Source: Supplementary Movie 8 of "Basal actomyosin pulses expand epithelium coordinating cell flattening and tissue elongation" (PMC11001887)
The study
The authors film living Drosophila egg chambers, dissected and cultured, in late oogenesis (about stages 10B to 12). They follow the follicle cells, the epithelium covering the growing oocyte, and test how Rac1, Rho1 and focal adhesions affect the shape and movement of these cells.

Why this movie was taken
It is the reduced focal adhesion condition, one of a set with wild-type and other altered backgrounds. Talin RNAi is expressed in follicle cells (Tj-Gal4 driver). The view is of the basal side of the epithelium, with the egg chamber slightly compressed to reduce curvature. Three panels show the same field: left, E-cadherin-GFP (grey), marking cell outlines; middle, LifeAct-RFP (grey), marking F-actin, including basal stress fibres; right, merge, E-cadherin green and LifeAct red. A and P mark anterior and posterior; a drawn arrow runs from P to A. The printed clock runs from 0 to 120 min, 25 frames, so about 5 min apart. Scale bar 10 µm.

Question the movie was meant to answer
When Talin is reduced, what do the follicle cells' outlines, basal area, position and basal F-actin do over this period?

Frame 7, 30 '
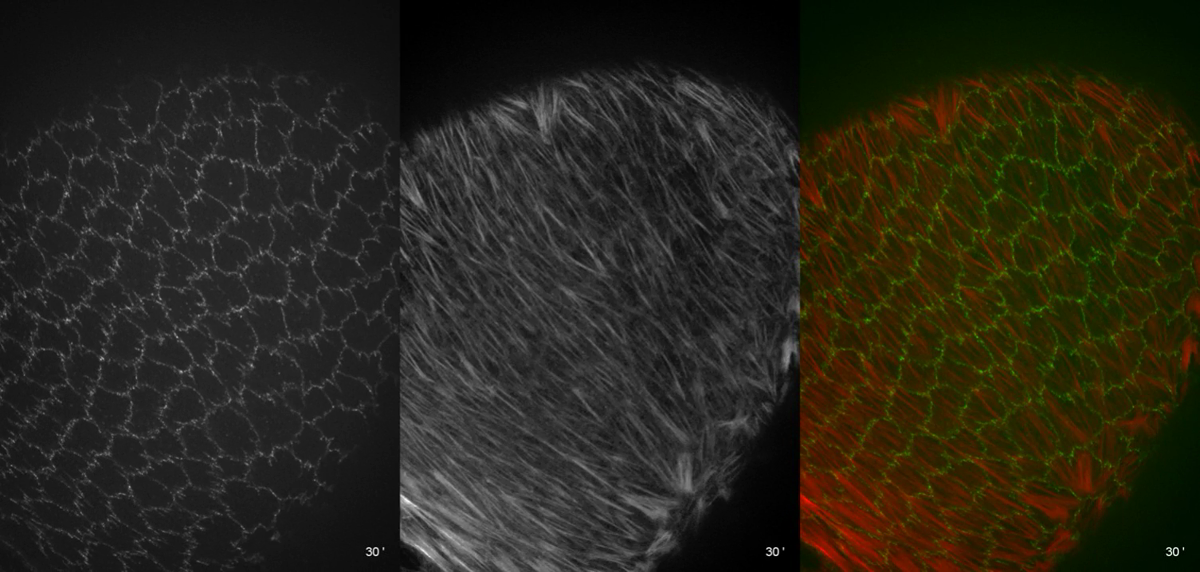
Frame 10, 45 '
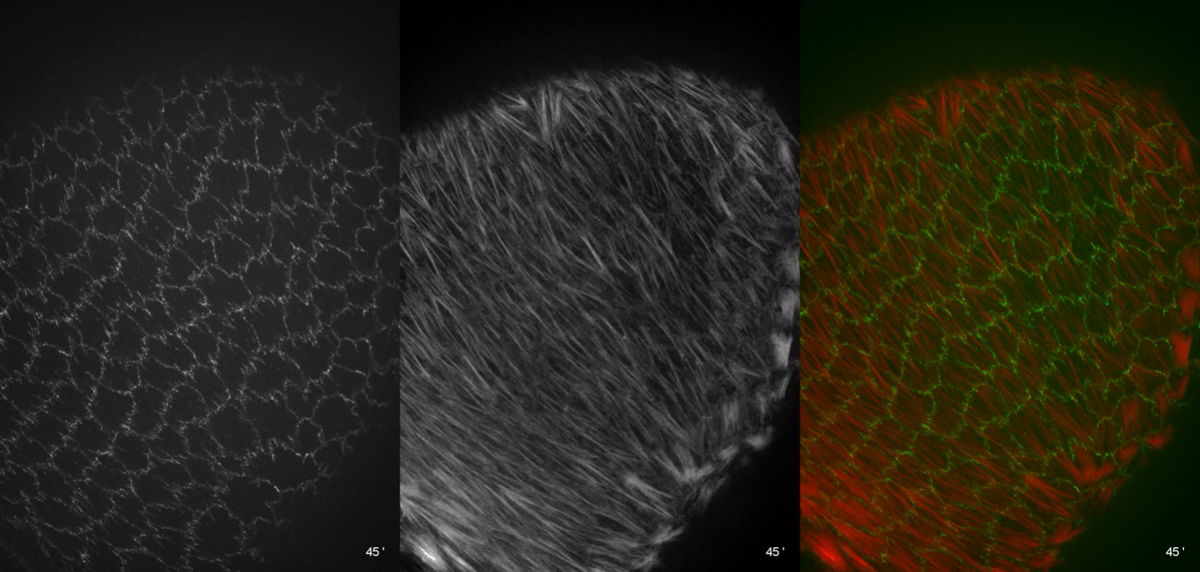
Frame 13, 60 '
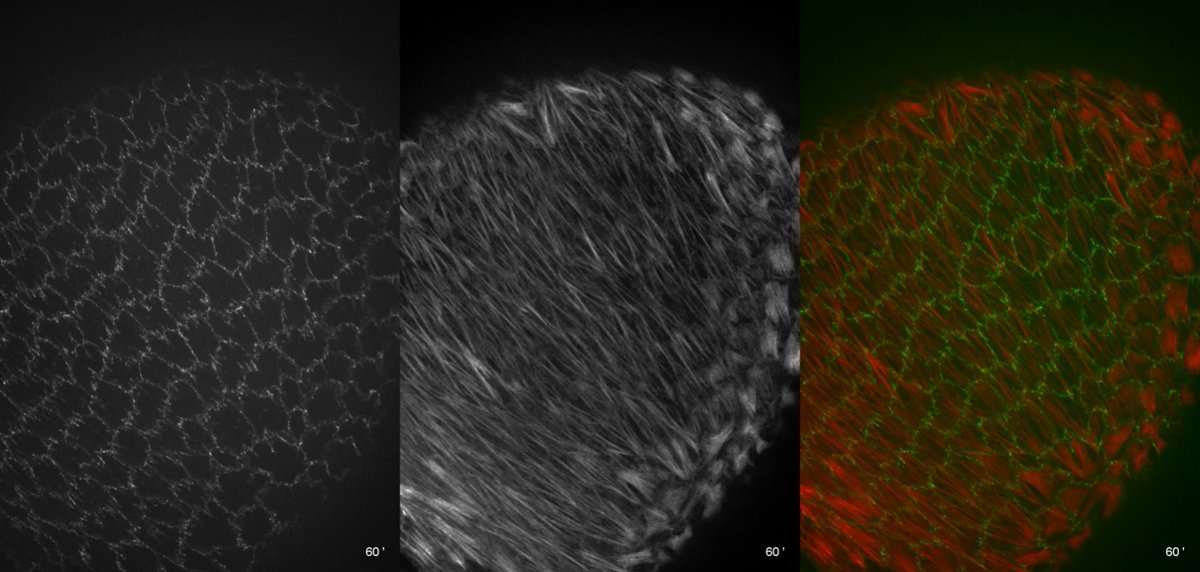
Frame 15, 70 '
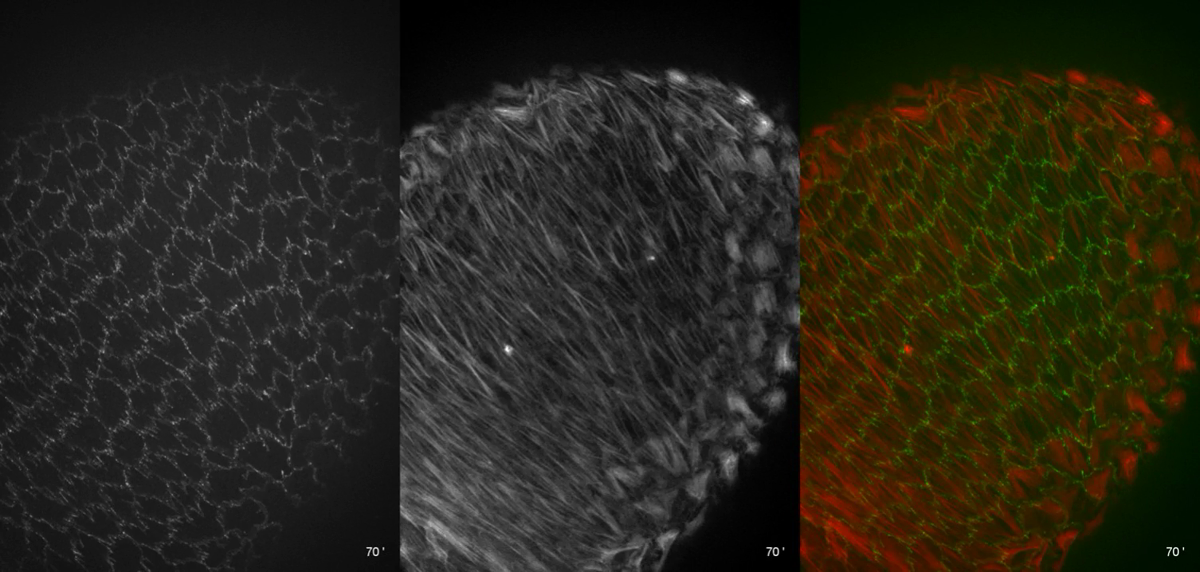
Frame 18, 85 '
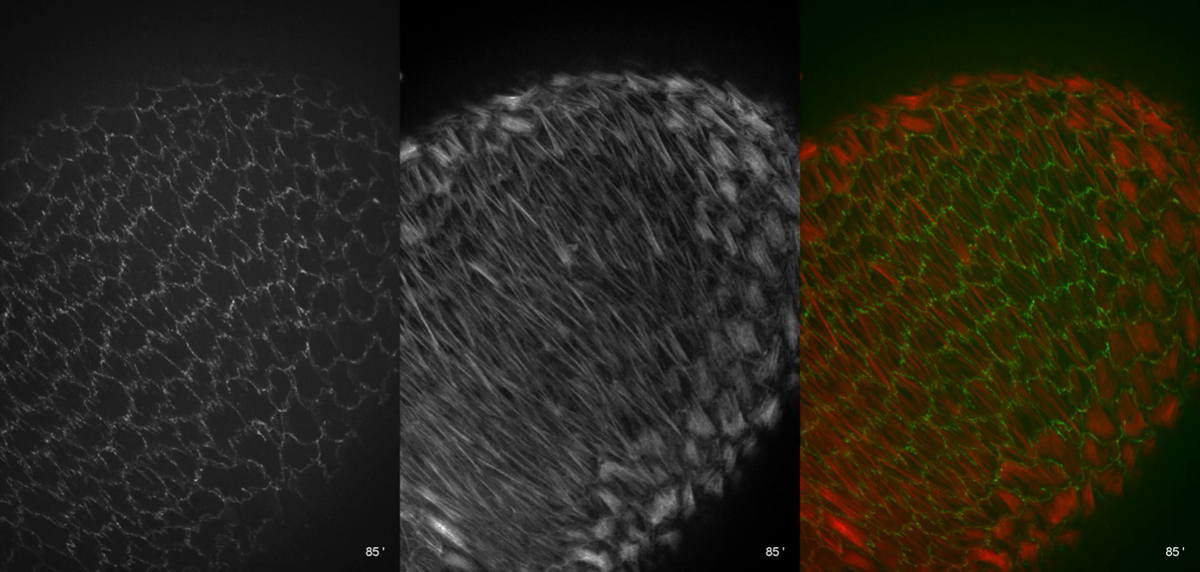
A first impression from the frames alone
Conversion of long stress fibres into one block per cell spreads inward, row by row, as a front. LifeAct shows a few dense patches at 30 min, a spaced row by 45 min, a band about two cells deep by 60 min and two to three deep by 85 min. The opposite flank develops a similar band only after about 100 min. Rim area falls first and interior area later. Myosin pull probably drives each conversion, but the order is unexplained: it could be a developmental timing gradient, a mechanical relay in which shrinking cells load the next row, or higher curvature and less compression at the rim. A new row every 15-20 min looks more like local propagation than a simultaneous stage change. Flank cells pulled into view widen the band and must be separated from true recruitment.

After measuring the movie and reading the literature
Actin blocks appear near edge before centre
In one Talin-depleted fly egg chamber, long basal actin fibres in cells near the edge of view gather into dense blocks while cells in the centre mostly keep their fibres, a layout that resembles the regional wave the authors already describe in normal egg chambers.

What is missing comes first. This is one chamber, followed by smoothed 2D flow without cell segmentation or surface projection. Its orientation is not stated, and rim distance was not separated from anterior-posterior position. The cause of the order is therefore untested.

What is seen is a regional change in basal actin. Long fibres are replaced by dense blocks at the posterior-lateral rim by 30-45 min, a band by 60-75 min and much of the posterior half by 120 min. Part of this is inflow: material starting at the rim moves inward by roughly one cell, and the outermost row at 85 min is largely new in view. But points chosen only by starting depth (45-85 px) also change in view by 75-85 min: from .07 to .56 posteriorly (n=38), .04 to .33 on the upper flank (n=46) and .03 to .25 at lower right (n=50), against .00 to .09 in the interior (n=115). Blocks appear in 6 of 9 randomly chosen near-rim crops, two of them in an adjacent cell, and in 0 of 3 interior crops. Frames 19-25 are blurred, and the two upper-flank blocks are clear only there.

A neat row-by-row front is not shown. Median conversion times are not steadily later with depth (posterior 40/55/65/25 min), the lower-right fraction falls back from .32 to .25, and the opposite flank begins by about 75 min. Patches near the edge shrink before the interior in 3 of 3 regions, but depth order within a region appears in only 1 of 3.

The order is seen in 1 of 5 other movies: wild-type Movie 1, in myosin, by untracked rings. It is absent by the same measure in wild-type Movie 4 and Paxillin Movie 7, and by eye in Rac1DN and Rho1DN.

The best account is still the source paper's regional wave (about 50%). The authors map posterior and flank regions with a spared dorsal centre, told a referee that the middle of Movie 1 does not take part, and draw reduced adhesion as 'Normal WAVE'. Against it, they state that posterior cells enter the increasing and spreading phases together. Curvature, relay and inflow remain open.

What is left as new is small: position-resolved actin change in one Talin RNAi chamber, with shrinking patches. A contrast with wild-type expansion was not tested, and published areas do not support it. Segmenting several control and Talin RNAi chambers on a projected surface would decide.

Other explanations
1) Mechanical relay (about 15%). For: patches shrink where blocks form. Against: no row timing; posterior patches at all three depths are already .72-.80 at 60 min, the outermost least reduced. Ablation or relaxation not available.
2) Curvature or unequal compression at the rim (about 20%). For: the band follows the chamber outline. Against: tracked points convert while moving inward, though they still begin near the rim, so this is weak; WT Movie 4 has a rim and no clean front. Methods say compression left oscillation pattern, intensity and period similar, which does not test this stage's blocks.
3) Mainly inflow of cells already holding blocks (about 10% as the main cause). It explains much of the outermost row, and .32 of the traceable 38-68 px block points already scored as block at 0 min. Against: 45-85 px points rise from .03-.07 to .25-.56.
4) Focus or encoding artefact (under 5%). It affects frames 19-25; blocks are sharp by frames 10-16.

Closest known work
PMC11001887 (source; opened) is the nearest. Same: blocks, stage, regional order in wild type, and a 'normal wave' drawn for reduced adhesion. Left as new: only a position-resolved description of the actin change in one Talin RNAi chamber, and patch shrinkage there.
PMC7263567 (opened by keyword, no match for the terms tried): by its abstract, integrins control basal actomyosin architecture and mechanics; no wave seen.
PMC5507772 (keyword passages read): laminin-integrin levels set timing and speed of early-stage rotation.
PMC5399299 (abstract only): cell-matrix adhesion positively regulates basal Rho1, ROCK and myosin activity.
PMC7703951 (abstract only): anterior-to-posterior flattening wave over nurse cells; different cells and direction.

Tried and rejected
Coherence maps: confounded by late blur. Fixed-threshold conversion times: false early calls at the rim, where crossed fibres and edge contrast score as blocks; 82 of 101 rim points 'converted', median 17.5 min, so this ring is not used as evidence. Fixed rings mix inflow with conversion. Scale could not be read automatically, so micrometres are omitted or rough. The earlier statements that area loss follows depth order, that Movie 7 repeats the order, and that adhesion reverses the sign of area change went beyond the measurements and are withdrawn. Searches found no other report of this front, which is not proof of absence.

